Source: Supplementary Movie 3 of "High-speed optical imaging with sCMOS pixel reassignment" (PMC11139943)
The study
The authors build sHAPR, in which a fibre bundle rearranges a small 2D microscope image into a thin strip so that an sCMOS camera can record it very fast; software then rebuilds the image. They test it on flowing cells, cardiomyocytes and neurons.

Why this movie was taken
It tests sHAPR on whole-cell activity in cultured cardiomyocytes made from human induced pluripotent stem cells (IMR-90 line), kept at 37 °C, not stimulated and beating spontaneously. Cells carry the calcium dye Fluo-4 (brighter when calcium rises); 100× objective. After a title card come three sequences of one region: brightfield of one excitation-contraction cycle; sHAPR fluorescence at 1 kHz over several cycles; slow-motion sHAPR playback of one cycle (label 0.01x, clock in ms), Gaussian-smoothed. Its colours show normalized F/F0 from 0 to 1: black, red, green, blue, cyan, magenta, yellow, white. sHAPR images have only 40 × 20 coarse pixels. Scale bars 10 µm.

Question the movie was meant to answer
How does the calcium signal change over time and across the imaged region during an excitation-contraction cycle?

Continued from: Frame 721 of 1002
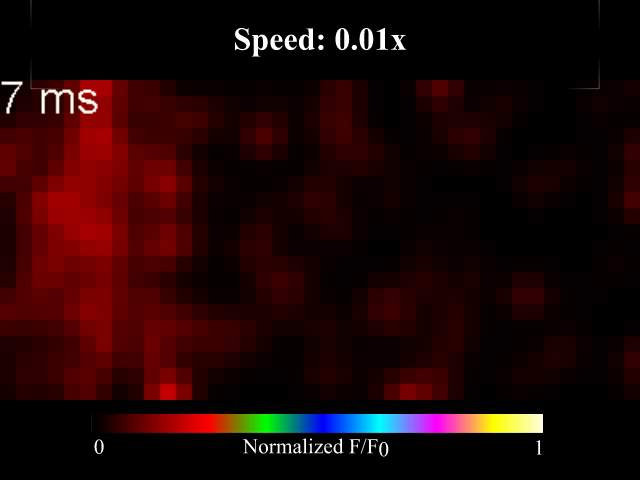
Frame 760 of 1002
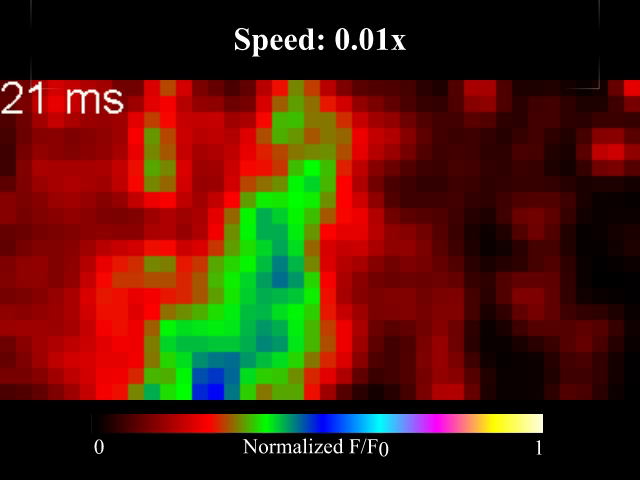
The cardiomyocytes begin releasing calcium, and the finer timing exposes a small lead at one end of the oblique zone. Fluo-4 is faintly raised along most of that zone by 11 ms, after a weak field-wide brightening that soon fades at the weak responder and so is probably flicker. The end of the zone cut off by the field edge is highest at 14-16 ms. A separate mid-zone patch climbs by 18 ms, and nearly the whole length is raised by 21 ms.

A diffusion-driven calcium wave near 100 µm/s would cover only about 1 µm in 10 ms, whereas this rise engages roughly 30 µm. The separate patch also argues against a single advancing front. An action potential probably triggers the membrane almost at once, while ryanodine-receptor clusters release with different delays or strengths. A release site outside the field could still contribute to the early end.

The flank toward the weak responder has gained little, so it lags the centre or rises more slowly, a difference the coarser sampling had hidden.

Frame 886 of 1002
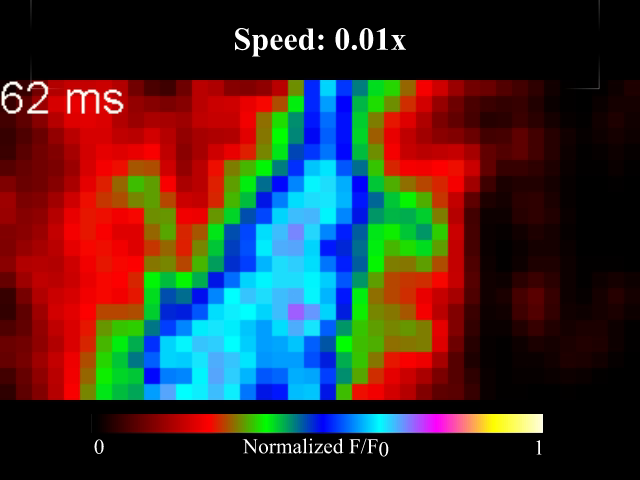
The cardiomyocytes climb through the main upstroke. Fluo-4 in the oblique zone seems to dip at 24-27 ms, stall near 33 ms and jump by 41 ms, but most of the field, including the non-responding far end, brightens and dims about every 9 ms. These steps are therefore largely flicker in illumination or detection, not pauses in release. Averaged over that rhythm, the middle of the zone climbs with no clear pause from about 0.34 of the display scale near 24 ms to more than 0.6 by 62 ms, and the field-edge end stays among the brightest sites. Such a slow climb suggests that ryanodine-receptor clusters are recruited over time and calcium spreads inward, as expected with few T-tubules; in other such cells, central calcium can lag peripheral calcium by about 100 ms (PMC5808345).

The flank lags: it is still near 0.1 at 24 ms, rises across its width by 34-49 ms and reaches about 0.3 by 62 ms, when its outer part forms a separate local maximum. Diffusion over short distances takes about 30 ms per micrometre in these cells (PMC5808345), so weaker or later local release fits better than leakage from the centre, though early shortening may contribute. The far end stays near its floor apart from the flicker.

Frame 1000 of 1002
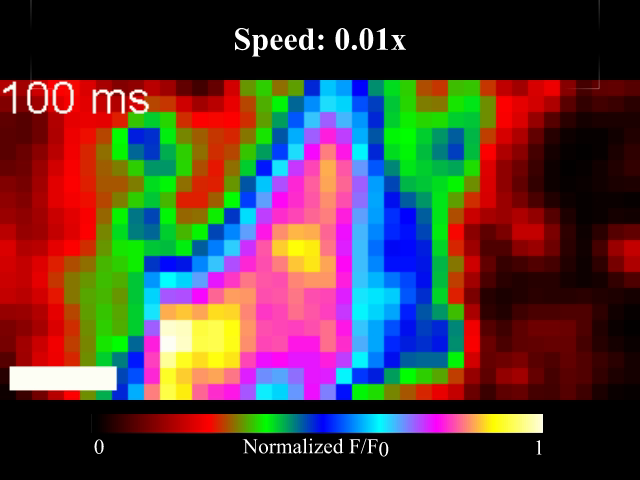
The cardiomyocytes carry calcium release toward its peak, and the rise slows, probably as release wanes while reuptake and buffering offset it. Averaged over the 9 ms field-wide flicker, which produces most of the apparent jumps and pauses, Fluo-4 in the middle of the oblique zone has made about nine-tenths of its climb by 68 ms and its field-edge end by 87 ms, with little gain after about 94 ms. The rise began near 8-10 ms, so it takes about 60-80 ms from one-tenth to nine-tenths.

The field-edge end reaches the highest level, but scaled to its own size it reaches half-rise together with the middle, near 35 ms; the zone's opposite end follows near 39 ms and the flank near 44 ms. The early lead is therefore mostly a larger response, whereas the flank truly seems to lag by about 10 ms, and it is still rising slowly at 100 ms. Cytoplasm on the opposite side gains about a third as much as the middle, a proportion closest to the first beat, so this is probably that beat. The far end shows only shifting spots.

The cycle stops here before any decline. Overall, this favours near-synchronous triggering, with ryanodine-receptor release differing locally in strength and speed. Dye loading, cell thickness or early contraction may contribute, and a millisecond electrical front remains unresolved.

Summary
Stem-cell-derived cardiomyocytes beat spontaneously. In general, their membrane drifts to threshold, L-type calcium entry triggers ryanodine receptors to release stored calcium, troponin-bound calcium permits shortening, and SERCA and the sodium-calcium exchanger restore rest. The movie shows calcium and motion, in separate recordings; the molecular steps are inferred.

In brightfield, the cytoplasm is near rest until 0.4 s, is carried 1-2 µm in one shared direction by 0.6-0.7 s, with one end moving first, and is more than half recovered by 1.0 s and nearly still by 1.6 s. In the 1 kHz recording, Fluo-4 rises four times, near 0.45, 3.2, 5.95 and 8.7 s. The regular intervals of about 2.75 s give about 22 beats per minute. Each transient rises within about 0.1 s and falls near its floor in roughly 0.5 s, with a faint tail of up to 0.75-0.85 s. Peaks do not alternate, but the last two are about a fifth lower than the first two. In slow motion, calcium leaves rest near 8-10 ms, reaches half its rise near 35 ms in the middle and roughly levels by 100 ms; the apparent steps are mostly a field-wide flicker of about 9 ms period.

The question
The movie answers this partly. It clearly shows repeated fast rises, slower decay and quiet diastole (frames 325-340, 409-427, 490-508 and 574-595). It also shows a repeatable regional pattern: the oblique central zone responds most, its flank less, and the far end barely at all, although brightfield shows moving cytoplasm there.

The slowed cycle (frames 721-1000), probably the first beat, shows the zone rising along roughly 30 µm within tens of milliseconds. Scaled to its own size, the brightest field-edge end has little or no lead over the middle, while the flank lags by about 10 ms. Calcium waves at 50-120 µm/s (PMC13754233, PMC9842683) would need 250-600 ms, so near-synchronous triggering with locally different release is favoured. An electrical front near 200 µm/ms (PMC5570338) would cross the field in one image. Propagation direction and speed remain unresolved because of noise and flicker, and playback stops before decay.

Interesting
First, the upstroke takes some 60-80 ms. Sparse T-tubules and late recruitment of release sites could explain this, as delayed central calcium is known in such cells (PMC5808345, PMC10060306). I am fairly sure the rise is slow, less sure why. Membrane staining with fast confocal line scans, or comparison with matured cells, would test it.

Second, the flank lags the centre by about 10 ms and is still rising slowly at 100 ms. Diffusion is too slow to carry calcium there in that time, so later local release is more likely, though early shortening or a display floor that hides the first small rise could contribute. My confidence is moderate, as this is one cycle. Aligning many beats, adding a voltage dye and blocking myosin with blebbistatin would distinguish these.

Third, peaks fall by about a fifth after two beats, and the end opposite the weak responder falls to about a quarter of its first response, with its resting level also drifting down. Bleaching or baseline drift seems at least as likely as smaller release. I am fairly sure of the fall, not of its cause. A longer recording with a calcium-insensitive dye would tell. A tendency for the centre to lose signal before the flank appears in the later beats but not the first, and is too close to the flicker to rely on.

